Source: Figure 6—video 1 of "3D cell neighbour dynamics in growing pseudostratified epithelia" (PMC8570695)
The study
The authors use light-sheet microscopy of embryonic mouse lungs, cleared or live in culture, with cell segmentation, to study how epithelial cells are shaped and arranged against their neighbours in three dimensions.

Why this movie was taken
It is the full live recording from which a shorter stretch (11 time points, just over 3 h) was taken for segmenting cells; the top bud was used for quantifications. The sample is an E12.5 lung rudiment, Shh GFP-Cre/+; Rosa26 mTmG, with no drug or other perturbation described. Cell membranes are green (membrane GFP, after Cre excision) in the epithelium and red (membrane tdTomato) in the surrounding mesenchyme. The explant sits in Matrigel inside a hollow agarose cylinder, in medium at 37°C, imaged with a 20x/1.0 water objective on a Zeiss Z.1. Single panel, one image every 20 min for 10 h; printed clock 0 to 600 min; each image is repeated over many video frames. Scale bar 50 µm. Whether the view is a 3D rendering or a projection is not stated.

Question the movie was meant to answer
What, if anything, happens to the shape, size and position of the epithelial buds and the tissue around them over 10 h in culture?

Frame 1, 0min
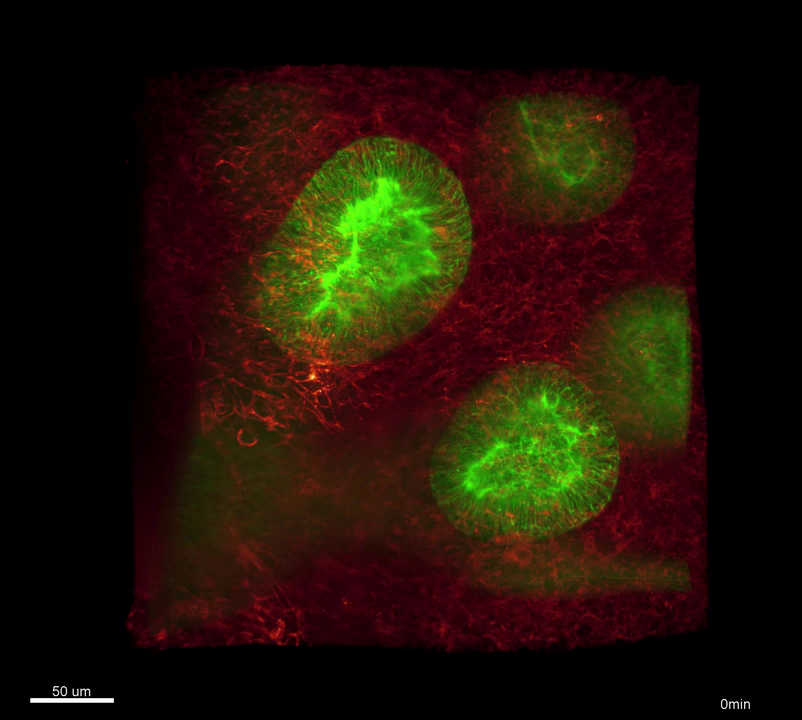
The embryonic lung at E12.5 is a branching epithelial tube embedded in loose mesenchyme, and its distal buds are where new airway forms. Shh-driven Cre has switched the epithelium to membrane GFP, while the mesenchyme keeps membrane tdTomato, so the boundary between the two tissues is sharp. From other work, mesenchymal FGF10 drives bud growth and epithelial SHH signals back. Proliferation, luminal fluid pressure and the surrounding matrix and smooth muscle also help shape the buds. The recording asks whether buds grow, change shape or move over 10 h in culture.

At the start, the two clearest buds are smooth, closed and rounded, roughly 150 µm and 120 µm long. Their cells are tall and thin: GFP-marked lateral membranes run radially from the basal outline to the lumen, as in a pseudostratified epithelium. GFP is strongest around the irregular lumens, probably because the narrow apical ends pack much membrane together. Fainter epithelial domains nearby are probably other buds and stalks, dimmed by depth. Mesenchymal cells fill the space between buds as a fine meshwork, with longer processes beside the upper bud. tdTomato over the buds could be overlying mesenchyme or protein left from before excision. Neither bud shows a cleft, so no split is evident yet.

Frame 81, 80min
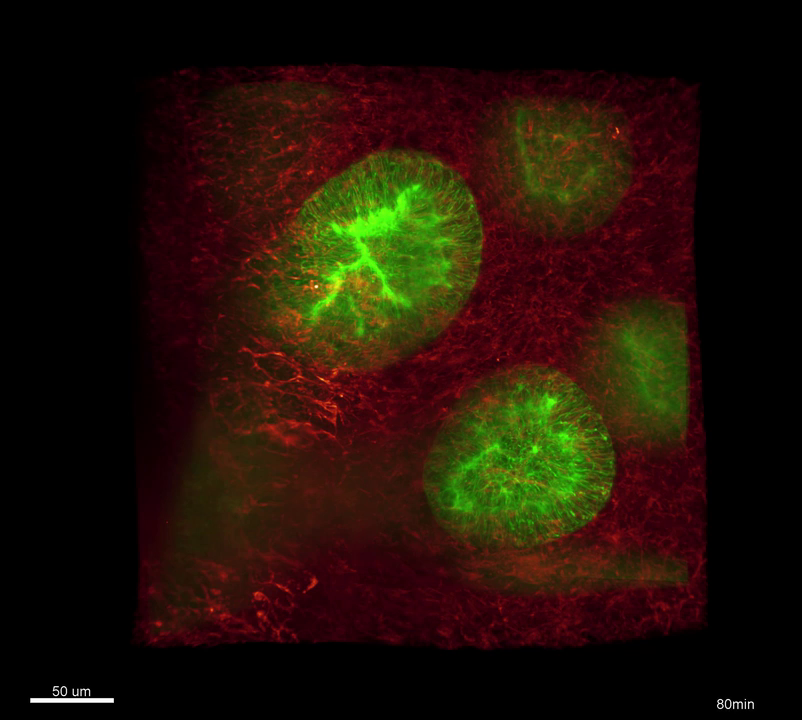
The upper bud is remodelling its inner, apical surface faster than its outer wall. The strong GFP around its lumen changes from a broad patch with one diagonal arm into a forked set of narrow lines. The fork appears within about 40 min, then changes more slowly. Probably the lumen is narrowing or folding, bringing opposed apical surfaces together; a drop in luminal fluid or squeezing from outside could do this. In other early lungs, including ones cultured in a light-sheet microscope, airway tubes have narrow lumens with closely apposed apical sides, widening at tips (PMC8126414). A tilt of the bud could also change how the lumen appears.

The basal outline stays smooth, so the forked lumen is not yet a bud split. The upper bud shifts about 8 µm toward the lower bud without enlarging: its leading edge advances 5–9 µm while the opposite edge withdraws about 10 µm. The mesenchyme around it moves the same way by a similar amount, so this is probably tissue carried together rather than bud growth. The lower bud keeps its size and almost its place, but its lumen border blurs behind a finer mesh of membranes, perhaps because it moved in depth. Mesenchymal processes near the upper bud also rearrange between time points, suggesting motile cells in a loose tissue.

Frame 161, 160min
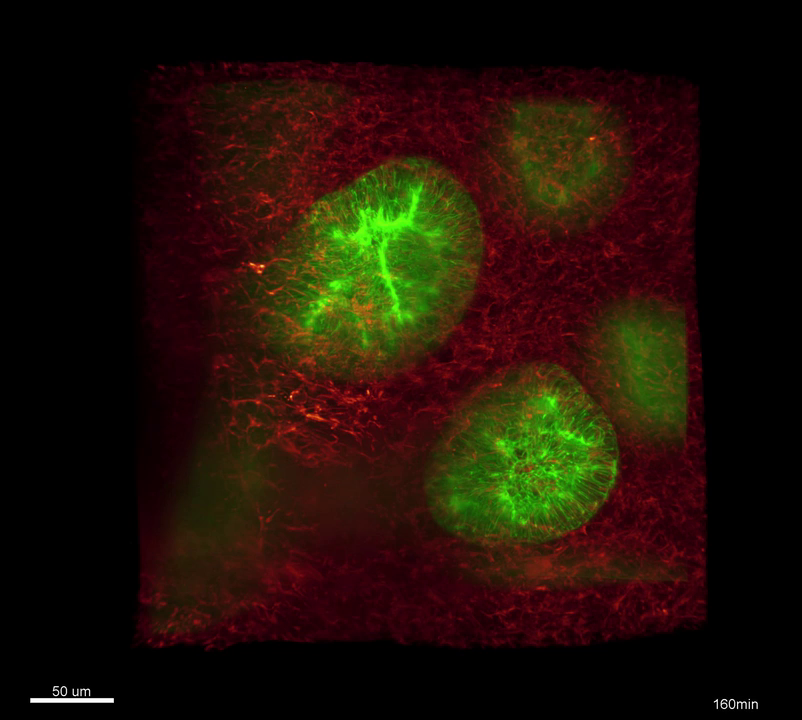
The upper bud keeps reshaping its lumen while its overall size holds. One arm of the apical fork straightens into a thin line about 50 µm long, as expected of a slit where opposed apical surfaces lie close together. The other arm loses its link to the junction and breaks into diffuse patches by 160 min. That part of the lumen may be reopening or tilting out of the plane, so general closure is not supported.

The upper bud's outer wall now changes too: late in the interval its upper flank flattens from a smooth arc, most clearly by 160 min. Uneven epithelial tension or mesenchymal pressure could do this, as could rotation; it is not yet a cleft.

In the lower bud, the lumen line gives way to a net of membranes with radial spokes, probably cells viewed end-on as the bud shifts or tilts. Its outline turns slightly angular without clear growth. Nearby, long looped mesenchymal processes give way to shorter ones, again suggesting motile cells.

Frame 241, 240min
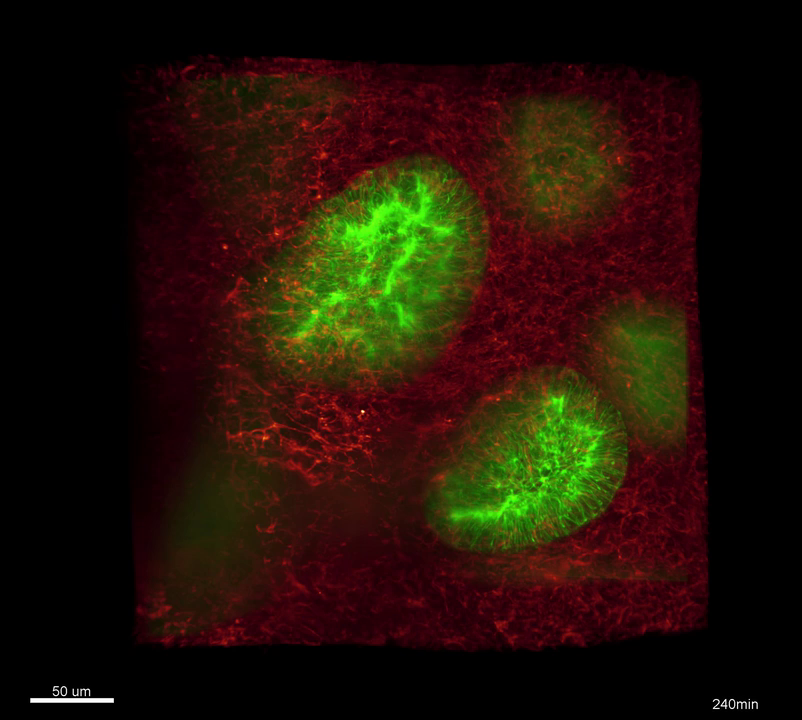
The upper bud's lumen keeps changing shape without narrowing steadily in one direction. The arm that had faded returns as a line and rejoins the fork by 200 min, so my earlier idea that it was reopening is weaker; bending in and out of view fits better. From 220 min the straight slit breaks up, and by 240 min it is short and slanted, while the apical membrane above it forms a broader, branched patch. Shifting fluid or uneven epithelial tension could do this, as could tilt. The flattened flank persists without a cleft. The upper bud now begins to lengthen: its lower end advances about 8 µm while the opposite end moves about 4 µm, and its outline reaches roughly 157 µm.

The lower bud becomes more oval without covering more area. It lengthens by about 13 µm as both ends advance, and narrows by about 8 µm as the wall facing the upper bud withdraws; epithelial rearrangement or rotation fits better than simple growth. Rounded cell outlines about 10–13 µm across stand out in its membrane net at 200 min, then become less distinct. They may be cells rounding for division, which in pseudostratified epithelia occurs apically, but no division is resolved. A lumen line about 40 µm long then emerges toward one end. Mesenchymal processes rearrange again.

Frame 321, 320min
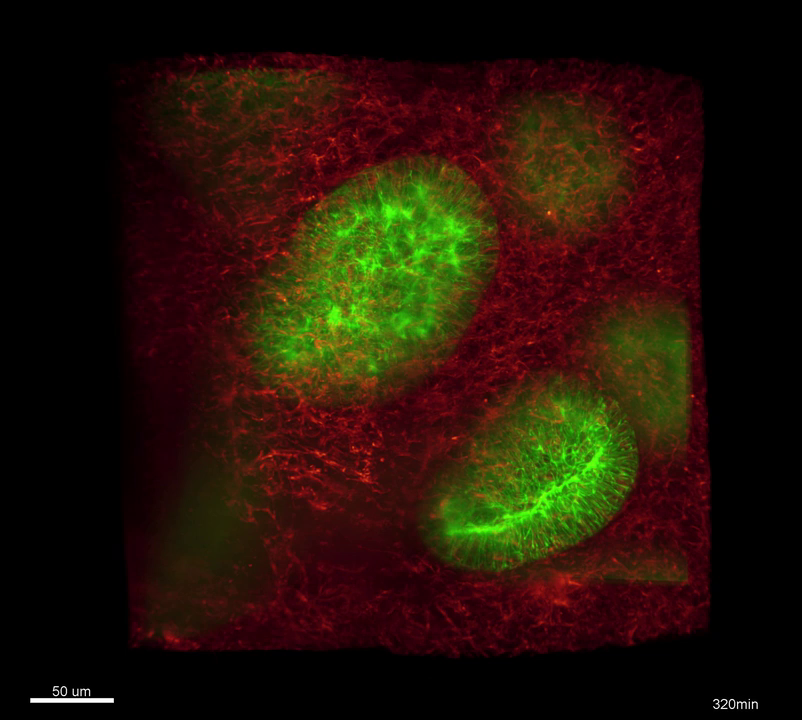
The two buds now change in opposite ways inside, and both gain in visible outline, by about 14% in area for the upper and 11% for the lower. In the lower bud, the short lumen line and membrane net join into one curved apical seam about 100 µm long, running parallel to the outer wall. It is recognisable by 260 min and sharp by 320 min. Tall cells radiate from it to the basal surface, as expected where opposed apical faces meet in a flattened lumen. The bud may instead have turned until its lumen is seen edge-on. Rounded cells about 12 µm across stand out again at 260–280 min, at least one of them within the tall layer rather than at the seam.

The upper bud's slit lengthens again by 280 min, then fragments into scattered patches within a membrane mesh by 320 min. Its lumen may be widening or bending, or overlying cells may now be seen end-on. Its flattened flank rounds again locally, so that flattening was probably not an early cleft.

The upper bud's lower end advances about 12 µm and the lower bud's outer and lower walls about 7–14 µm. The lower bud's wall facing the upper bud withdraws about 5 µm, so part of its change is displacement or rotation. Fainter neighbours barely move, which keeps local growth plausible.

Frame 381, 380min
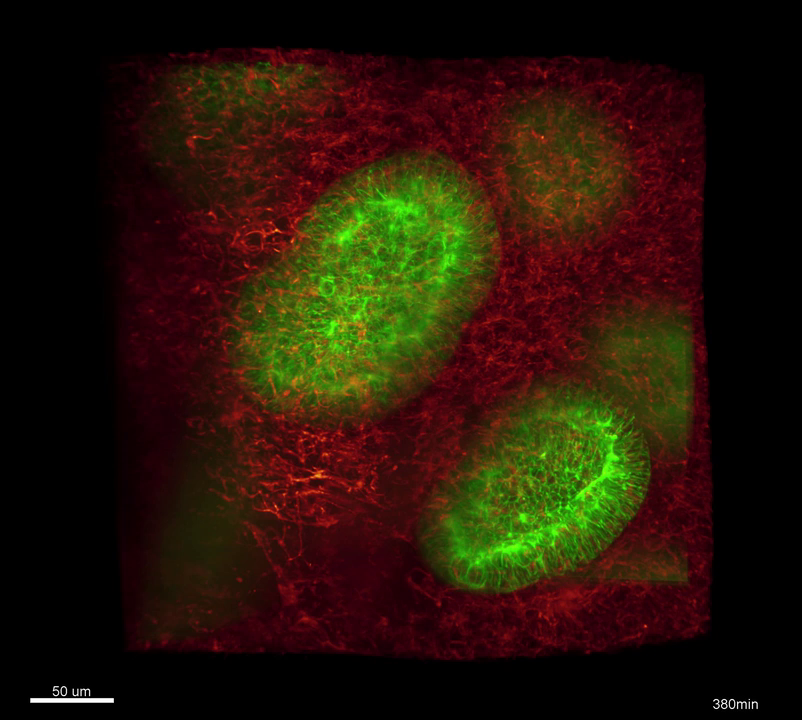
The lower bud is probably widening its lumen as its outer wall moves outward. The apical seam shifts out by roughly 10 µm, curves more and becomes less even, and the outer and lower walls advance about 8–14 µm. The tall cells between seam and wall keep a broadly similar height, so the layer moves as a unit. Behind the seam, a growing field of small polygonal outlines appears, as expected if cells are seen end-on. Tilt could expose them too, so widening is unproven.

Rounded cells about 10–12 µm across, like those seen earlier, become more frequent around this seam from 340 min. Several touch the seam, as apical mitotic rounding would predict, but others sit deeper in the tall layer, so their position is only weak support. At 380 min two lie side by side near the lower end, perhaps a dividing pair, though no division is resolved.

In the upper bud, scattered apical patches give way to a partial rim around a finer mesh, perhaps a broader lumen. Its lower end extends about 11 µm, while the upper flank becomes straight, then slightly concave, beside looped mesenchymal processes. This dent could be an early constriction, but the earlier flattening reversed.

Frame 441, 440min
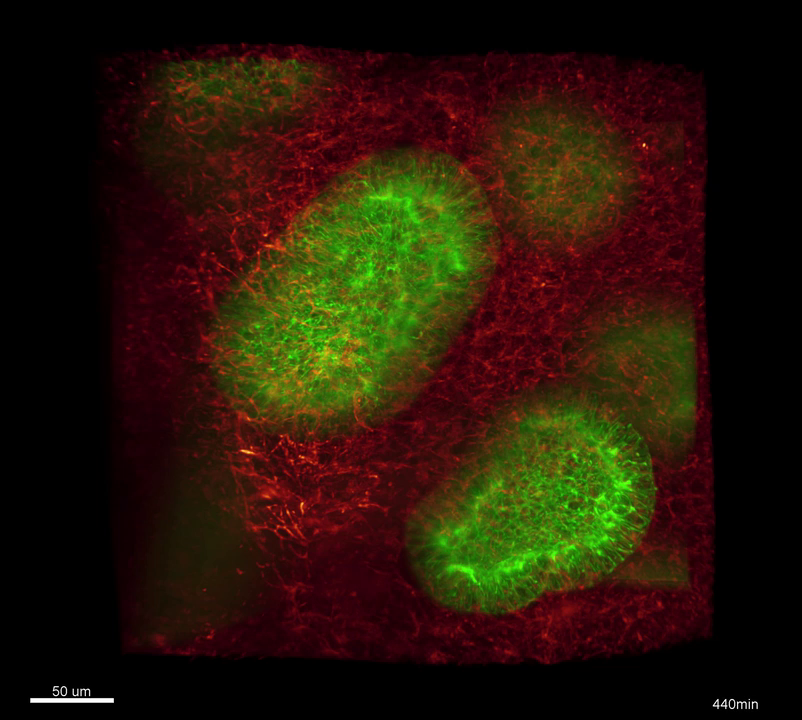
The lower bud may be starting to divide its outer wall into two bulges. The wall is smooth at 380 min, but by 420 min a shallow inward notch appears, and it persists at 440 min while the epithelium on either side bulges. Its lower wall moves out about 12 µm, so unequal outward growth or local resistance from mesenchyme or smooth muscle could cause the notch. Folding or rotation could too, and 20–40 min is too short to call it a branch point. The apical seam opens into an uneven rim around a wider field of polygonal outlines, which supports lumen widening, although tilt still fits.

The upper bud lengthens in one direction: its lower end advances about 10–13 µm while its opposite end stays nearly still, making local growth likelier. Its upper-flank dent deepens at 400 min, then straightens by 440 min, so it was not a lasting constriction. Mesenchymal processes beyond the advancing end shift the same way, perhaps pushed by it.

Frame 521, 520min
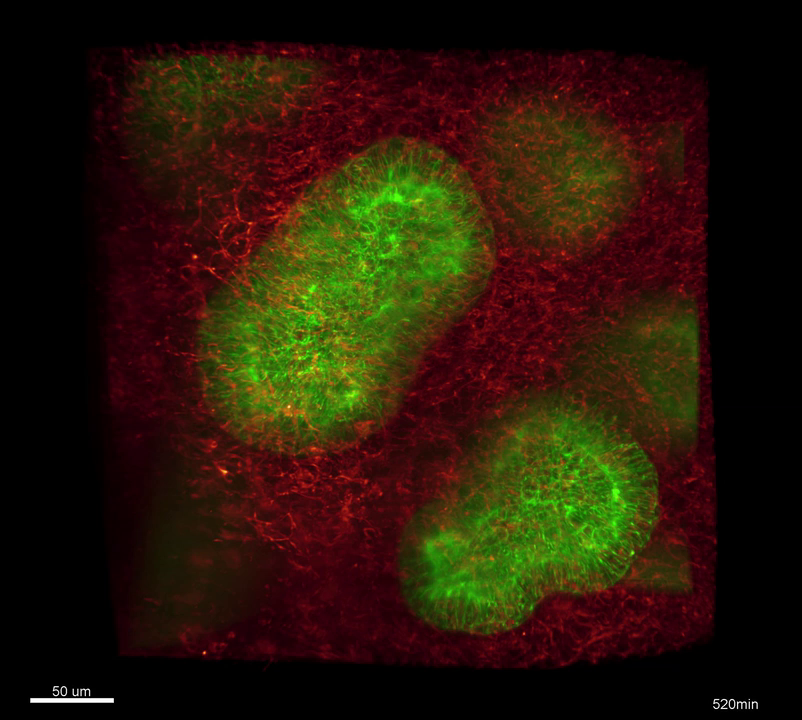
The lower bud is now very probably branching: its notch has lasted about 100 min and deepened from about 4 to 12 µm into a cleft separating a smaller and a larger lobe. The cleft base barely moves while the smaller lobe's wall advances about 12 µm, so the cleft forms at least partly because growth passes it on either side. From 460 min the opposite flank, facing the upper bud, also turns shallowly concave, so the bud gains a neck between its lobes. Local restraint probably contributes. Smooth muscle does this in some studies of lung branching, but its role is disputed (PMC7835514) and it is unlabelled here; only mesenchymal meshwork is visible in the cleft. The apical rim bends inward opposite the cleft by 480 min, so the whole epithelial layer folds, not just its basal surface. The rim then breaks into patches, and the lumen still appears shared.

The upper bud lengthens by about 14 µm, almost all at its lower end. Between 480 and 520 min its flank facing the lower bud turns from straight to concave, giving a waist. This could be an early constriction, but its earlier dents reversed. Such asymmetric reshaping makes rotation alone an unlikely explanation for either bud.

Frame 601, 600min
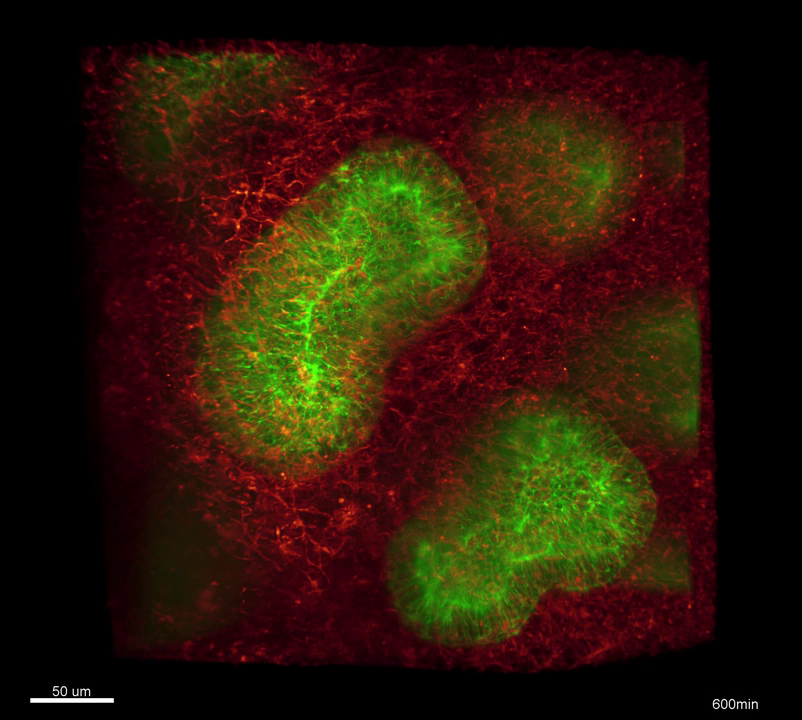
The upper bud is now bending, probably beginning a cleft of its own, while its enlargement stops. The waist facing the lower bud deepens steadily for 80 min, from about 8 to 22 µm, unlike its earlier dents. The wall there moves inward by roughly 15 µm and the lower end swings about 14 µm, but the bud's span and outline area hardly change. Growth past a fixed point is therefore not enough; local tension, mesenchymal resistance or falling lumen pressure could pull or push the wall in, and some rotation remains possible. From 580 min the scattered apical patches join into a bent seam about 80 µm long. It may mark closely opposed apical faces or one face seen edge-on along the bend; the study's cell-segmentation record (Figure 6—video 3), apparently of this bud, still shows an open lumen about 30 µm wide.

The lower bud keeps its cleft, whose base stays nearly still as the smaller lobe advances about 5–8 µm. The flank opposite is now about 8–11 µm concave, so the neck persists, while the larger lobe's far shoulder withdraws about 6 µm and total outline area is steady. The lobes remain joined.

Beside the upper bud, closed rings of tdTomato membrane about 14–17 µm across stand out from 540 min, and most change within 20 min. Some earlier "looped processes" may therefore be rounded mesenchymal cells, perhaps in mitosis.

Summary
In the embryonic lung, polarised epithelial buds grow within motile mesenchyme. From other work, mesenchymal FGF10 and epithelial SHH regulate this growth, but neither signal is visible here. Membrane GFP shows tall epithelial cells running between the basal outline and the lumen.

For the first 200 min, neither bud enlarges. The upper bud remodels its apical surface, forming a forked lumen by 80 min that repeatedly changes, and it drifts with its surrounding mesenchyme toward the lower bud. The lower bud then lengthens and narrows, and gains a curved apical seam by 320 min, probably a flattened lumen.

From about 220–300 min until about 500 min both buds enlarge in outline. The upper bud elongates mainly at one end. The lower bud's outer wall advances, and a notch appears there by 420 min and deepens into a lasting cleft; its opposite flank also turns concave from 460 min, leaving a neck between two lobes. After about 520 min enlargement stops while reshaping continues: the upper bud's flank facing the lower bud folds inward until the bud is bent. Mesenchymal cells rearrange throughout. Neither bud separates.

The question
Yes: both main buds enlarge in outline and change from rounded to lobed or bent. The upper bud lengthens from roughly 150 to 210 µm and the lower from roughly 120 to 170 µm. Width changes less: both narrow slightly, then widen by about 10% over the start. Outline area falls about 5% by 160 min, then rises about 60–70% by 520 min and levels off. Position changes modestly: the upper bud first shifts roughly 10 µm together with nearby mesenchyme, and later shifts come mainly from unequal advance of walls and ends. Mesenchyme moves ahead of the advancing ends and keeps filling the space. Fainter neighbours move less, and their growth is uncertain.

The movie answers this partly: clearly for outline and shape (0, 200, 320, 440, 520 and 600 min), but not for volume, cell number or cause. It shows one explant in an unstated view. The visible tissue block also widens by about 7–11%, perhaps as tissue moves toward the viewer, so depth and rotation could add to apparent growth, but probably not all of it.

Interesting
1. The two buds may indent differently. The lower cleft base barely moves while the smaller lobe grows past it; the upper wall moves inward about 15–20 µm after outline growth has stopped. This could mean local restraint versus active folding. Confidence is moderate, because rotation remains possible and the lower bud also indents on its other flank. Image smooth muscle and myosin live in 3D, then relax or cut tissue at each site.

2. The upper bud's lumen changes shape hours before its outer wall bends. Apical tension or fluid pressure may fluctuate without immediately changing the basal outline; narrow lumens with closely apposed apical sides are known in other early lungs (PMC8126414). I am fairly sure the apical pattern changes, but unsure how much is tilt. Segment lumen volume in 3D, label luminal fluid, and alter pressure or contractility.

3. Rounded cells appear in the lower bud from about 200 min and are more frequent around the seam from 340 min, as its wall advances. They may be mitotic cells adding to growth; confidence is low, since some lie away from the seam and no division is resolved. Image a nuclear reporter every few minutes, map division positions and orientations, and test whether blocking division stops elongation or the cleft.

